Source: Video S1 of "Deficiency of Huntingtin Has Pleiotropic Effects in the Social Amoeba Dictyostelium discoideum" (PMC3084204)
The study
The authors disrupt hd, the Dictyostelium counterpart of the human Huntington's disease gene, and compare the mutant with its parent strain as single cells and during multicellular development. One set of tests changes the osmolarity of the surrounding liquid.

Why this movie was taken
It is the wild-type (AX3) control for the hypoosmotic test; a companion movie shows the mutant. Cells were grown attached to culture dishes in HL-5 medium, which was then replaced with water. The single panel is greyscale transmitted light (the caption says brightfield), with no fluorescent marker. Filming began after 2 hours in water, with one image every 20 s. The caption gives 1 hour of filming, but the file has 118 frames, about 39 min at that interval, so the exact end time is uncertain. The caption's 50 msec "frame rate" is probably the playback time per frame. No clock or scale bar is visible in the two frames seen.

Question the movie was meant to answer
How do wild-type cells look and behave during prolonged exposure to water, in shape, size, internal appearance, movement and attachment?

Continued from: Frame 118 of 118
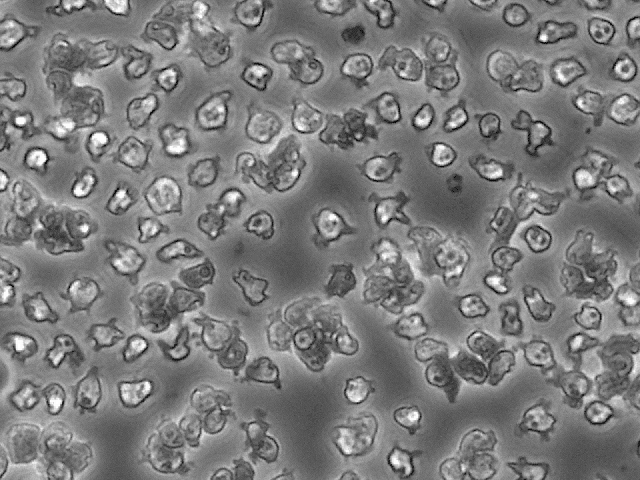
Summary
*Dictyostelium* cells have no wall, so in water they must keep expelling the water that enters. From other work, the contractile vacuole does this, while the actomyosin cortex shapes the cell and adhesion gives it traction. This movie shows the last two by their effects and, in a few cells, probable vacuole discharge.

From the start of filming, about 2 h into water, to about 39 min later at 20 s per image, the AX3 cells alternated between compact, bright forms and flat, angular ones, often within 1–2 min. Neighbours changed in opposite directions. One granular cell was flat near 7, 12 and 16 min and round near 9 and 14 min, then became irregular and was round again near 37 min. Spikes, lobes and forked processes formed and withdrew throughout. Clumps opened and tightened; a stretched bridge between cells parted near 18 min. Local protrusion, contraction and adhesion probably drove these changes. In the clearest vacuole case (frames 1–7), a dark inclusion deepened for about 100 s and vanished between two images while the cell's outline stayed almost unchanged. At the end the cells remained varied in shape, without general swelling or lysis.

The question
The movie answers most of it. Wild-type cells keep irregular shapes, spread, contract and make reversible contacts during prolonged water exposure (frames 1, 28, 64, 90 and 118). Most look attached: angular sheets and tapered processes imply traction, though adhesion was not tested. Two tracked isolated cells kept their average footprint within about 10% with no upward trend, but footprint is not volume. Swelling during the first 2 h was missed; in other work wild-type cells round up within 10 min of entering water and regain their shape by 20 min (PMC5012570). Inclusions that vanished abruptly (around frames 7, 12, 61 and 71) fit contractile vacuoles, whose known lifetime in water is about 100–120 s (PMC7262877), but without a marker some could be nuclei or endosomes, and discharge rate was not measured. Movement is mostly probing: one of these cells stayed within a third of a body length and the other within about one. In the companion movie the *hd* cells are already smooth, dark spheres without pseudopods, among debris, and the countable number falls from about 44 to 32. The contrast makes it clear what the wild-type cells are preventing.

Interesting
1. The isolated central cell and the granular cell remodel repeatedly but end near where they began (frames 1–118). Water may reduce persistent polarity, or these cells may simply be poor migrators. Their confinement is clear; the cause is a guess. Track many cells in HL-5, isotonic buffer and water, imaging F-actin and myosin II.

2. Clumps persist while members come and go (frames 1–118). Replacing HL-5 also starves the cells, so early developmental adhesion could contribute, although no aggregation streams appear. Reversibility is well supported; the developmental link is weak. Compare water with added nutrients or matched osmolarity, and test adhesion mutants.

3. One body near the top turns into a dark, soft-edged dome with pale vesicles (frames 78–97), then regains a rim and becomes an ordinary tapered cell (frames 98–104). It can be followed in every image, so it is probably the same cell. Its dark, smooth look recalls the swollen *hd* cells, so a temporary failure and recovery of water balance is possible; lifting out of focus is the main alternative. Confidence is low to moderate. Z-stacks with a vacuole marker and a dye that enters damaged cells would decide.

